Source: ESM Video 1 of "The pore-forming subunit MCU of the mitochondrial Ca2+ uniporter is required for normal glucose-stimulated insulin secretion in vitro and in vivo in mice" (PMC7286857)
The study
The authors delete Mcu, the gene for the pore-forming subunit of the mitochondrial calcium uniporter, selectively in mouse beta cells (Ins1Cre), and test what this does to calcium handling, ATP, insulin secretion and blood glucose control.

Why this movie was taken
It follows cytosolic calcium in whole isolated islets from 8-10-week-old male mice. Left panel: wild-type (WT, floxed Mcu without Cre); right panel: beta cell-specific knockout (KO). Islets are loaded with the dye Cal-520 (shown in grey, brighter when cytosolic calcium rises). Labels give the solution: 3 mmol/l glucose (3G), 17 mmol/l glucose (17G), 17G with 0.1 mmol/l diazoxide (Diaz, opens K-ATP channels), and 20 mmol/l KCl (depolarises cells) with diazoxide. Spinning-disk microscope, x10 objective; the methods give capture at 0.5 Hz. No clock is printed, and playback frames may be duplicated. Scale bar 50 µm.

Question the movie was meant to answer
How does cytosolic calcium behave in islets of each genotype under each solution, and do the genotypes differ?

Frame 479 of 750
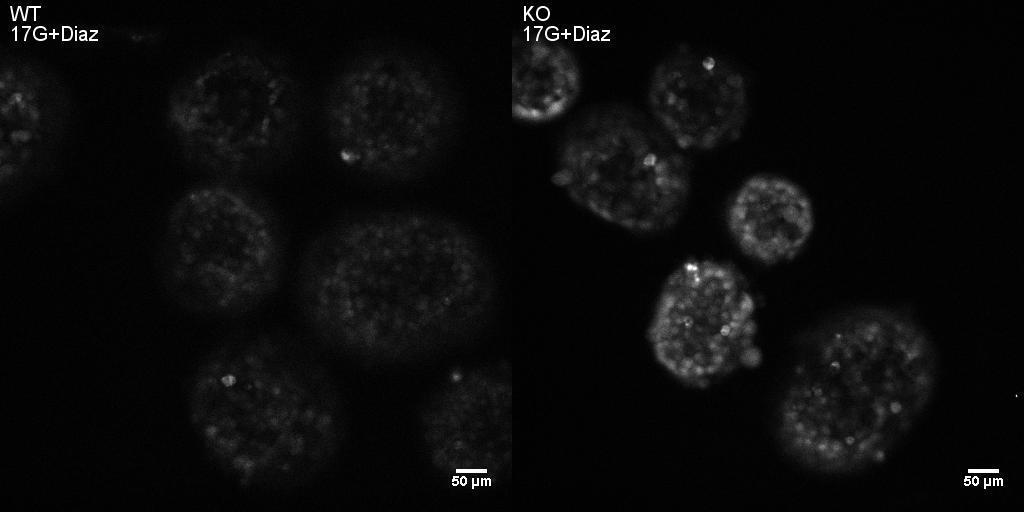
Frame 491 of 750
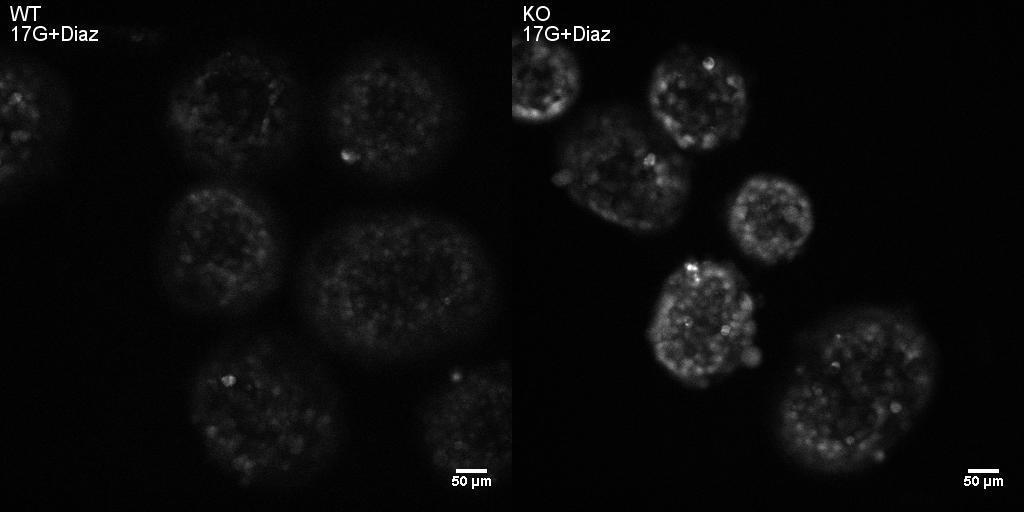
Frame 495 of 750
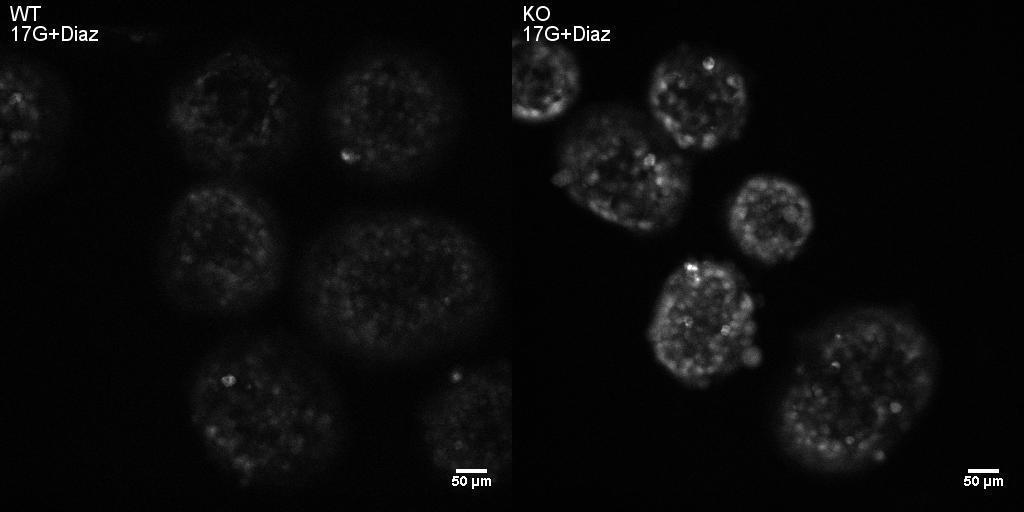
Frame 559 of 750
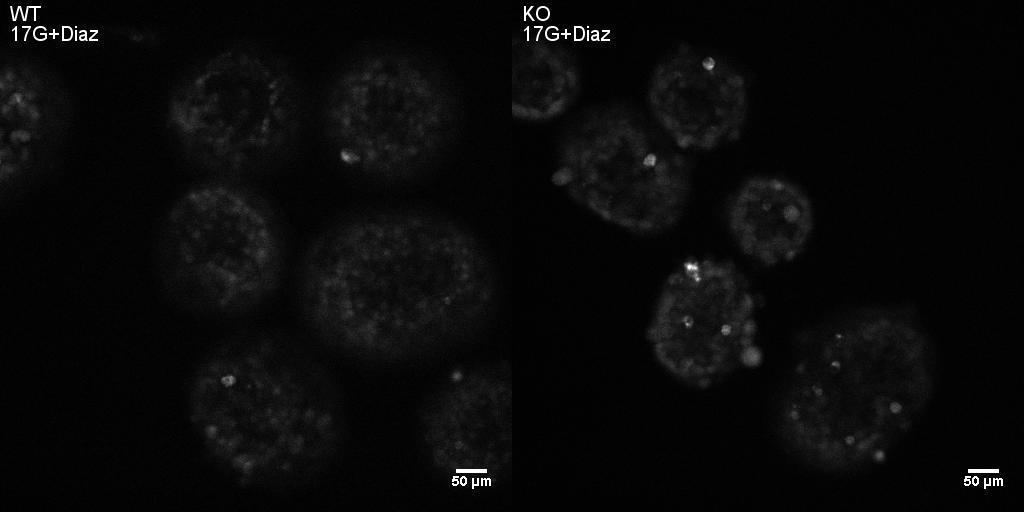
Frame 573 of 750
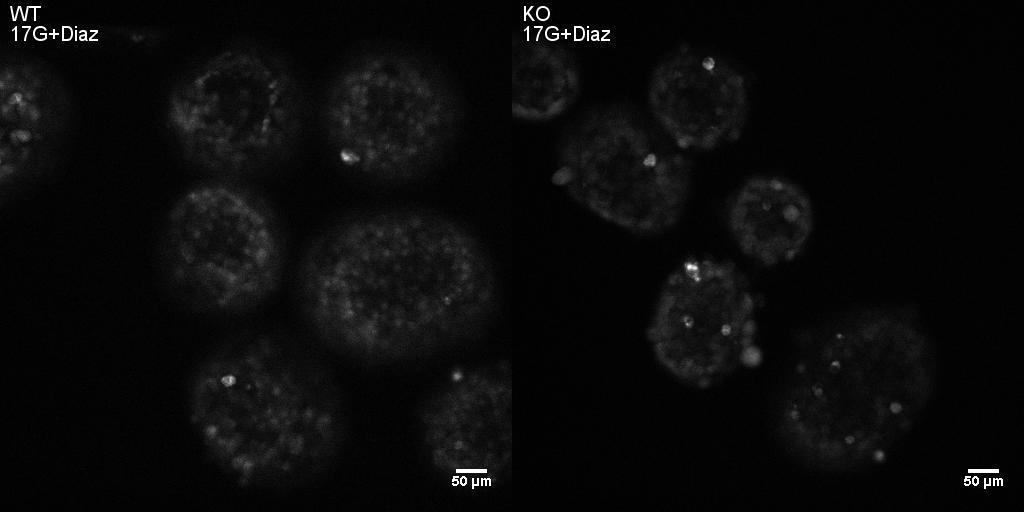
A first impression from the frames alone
Genotype timing reverses between solutions: KO is silenced earlier by diazoxide but reopened later by KCl. Seen: glucose onset is nearly simultaneous in the two recordings, KO islets lose calcium roughly 50 frames before WT under diazoxide, and WT islets rise about 14 frames before KO in KCl. KO is also still below its own glucose plateau near the end, whereas WT is back at or above its plateau. One fixed perfusion delay cannot produce zero, then KO-first, then WT-first. Established: K-ATP conductance depends on ATP/ADP and diazoxide increases it; the more K-ATP dominates, the closer the membrane sits to the potassium equilibrium potential. Inference: if KO beta cells had lower ATP/ADP, a smaller diazoxide dose would silence them, and during KCl they would be held nearer the potassium potential, giving a later and smaller calcium rise. One metabolic difference would then link both observations without altering the first glucose response. Switch-specific delivery differences remain a serious alternative.

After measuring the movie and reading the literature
Knockout timing swap is probably a perfusion effect
In one pair of recordings all six knockout islets lost calcium about 50 frames before all seven normal islets in diazoxide and regained it about 14 frames later in KCl, but the companion movie does not repeat the swap, so late delivery of solution in one recording is the likeliest, though unproven, cause.

The decisive test, a flow tracer or both genotypes in one chamber, is missing and cannot be run on these files; background and debris gave no marker of solution arrival. What follows about cause is inference.

What is seen: in diazoxide, six of six Mcu-knockout islets lose half their calcium signal (frames 529-547) before seven of seven wild-type islets (581-597). In KCl, seven of seven wild-type islets start rising (689-697) before six of six knockout islets (703-707). Wild-type flicker is shared by debris and dust, so it is illumination or scaling, and correcting it moves the loss only a few frames. The claim that knockout stays below its plateau is weaker, because those islets were still rising when the recording ended.

But these thirteen islets come from one recording per genotype. Islets sharing a chamber are not independent when the question is arrival time. In the companion mitochondrial-calcium movie, diazoxide half-loss is 507-527 in five usable wild-type regions and 523-555 in five knockout regions: no knockout-first order, if anything the reverse. The same method recovers an inserted 50-frame delay in five of five controls. Knockout is not late in KCl there either. Of four recordings, wild-type in this movie is the outlier, 130-144 frames after the label against 56-104 elsewhere. Once started, its fall is as fast as the knockout's, 16-22 against 14-28 frames. That looks like late arrival, and a small KCl delay in the other recording completes the swap.

The proposed link, lower ATP and more K-ATP dominance, is already drawn in the paper's Fig. 7 and backed by blunted ATP:ADP and raised Abcc8. Yet the averaged knockout trace responds to glucose earlier, about 28 s by eye, and higher. Averaged KCl departures nearly coincide, and the KCl area is not marked different.

Evidence against my reading: Fig. 2b shows knockout falling about 46 s earlier at diazoxide half-loss, and its KCl half-rise comes about 20 s later, though toward a higher level. Those means may include this trial. Two separate timing errors are needed, and the companion movie measures a different compartment.

I put delivery timing at about 70% and real diazoxide sensitivity at about 8%. The nearest opened paper besides the source, on MICU2, reports a smaller cytosolic potassium response by another mechanism. Nothing is left as new except an unexplained latency in one pair of recordings.

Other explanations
1. Lower ATP/ADP and more K-ATP dominance in KO (first reader), about 12%. Tests needed, graded diazoxide, K-ATP conductance and simultaneous ATP sensing in these islets: none can be run here. For: the paper shows blunted ATP:ADP, raised Abcc8 and a non-significantly weaker depolarisation, and Fig. 2b has a modest KO-first fall. Against: Fig. 2b mean glucose onset is about 28 s earlier in KO, glucose AUC is higher (p<0.001), Video 2 has no KO-first fall and no KO delay in KCl, KCl+diaz AUC is if anything higher in KO and not marked significant, and KCl-stimulated secretion is unchanged (data not shown).

2. Slow wash-in read through islet sensitivity or chamber position, about 10%. For: islets that start earlier in glucose tend to be silenced later (Spearman -0.69, p=0.09, 7 WT; -0.60, p=0.21, 6 KO), neither significant. Against: equal fall durations.

3. Smaller KCl rise from calcium-channel desensitisation, as proposed for MICU2-deficient cells, about 4%. It cannot explain the diazoxide order; calcium-channel currents in the source paper did not differ.

4. Flicker, drift or bleaching producing the timing, about 4%. Flicker correction moves WT by only a few frames. Truncation and bleaching do weaken the 'below plateau' statement.

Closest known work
Nearest: PMC7286857 (source; opened). Same experiment; Fig. 2b plots the averaged time courses and Fig. 7 proposes lower ATP with more K-ATP opening. It does not discuss latencies. What would be left as new is only a per-islet latency difference, which is not established as biological.

PMC8163986 (opened at passages): MICU2-deficient INS-1 cells have a lower ATP/ADP and a smaller cytosolic calcium response to high K+. Same direction as the KO KCl shortfall; different gene, cell type and mechanism, and no diazoxide latency in the passages read.

PMC13265134 (opened at passages): NZO beta cells with about half the K-ATP current are less polarised and have higher calcium in diazoxide. Same principle in the opposite direction; no uniporter change and no wash-in timing in the passages read.

PMC9265474 (review; searched inside for three key words): only its reference to the source paper was found.

Seven searches found no report of altered diazoxide or KCl latency in MCU-null islets; this covers titles and abstracts in PubMed Central only.

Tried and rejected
Automatic loss times in K1-K3 were first caught by oscillation dips (451-481) and replaced by last-crossing times. The idea that WT flicker faked the late loss was rejected after two corrections. One fixed delay or a uniform time stretch was rejected because the order is similar, KO-first, then WT-first. The first Video 2 half-losses in Wc and Wd were meaningless (sloping or oscillating baseline), so all regions were remeasured with one local-baseline method and a positive control; Wb stays unusable. A search for a passive tracer of solution arrival in background and debris found none. WT spots used as flicker references bleach over the movie (one from 70 to 30), so they were used only locally in time.

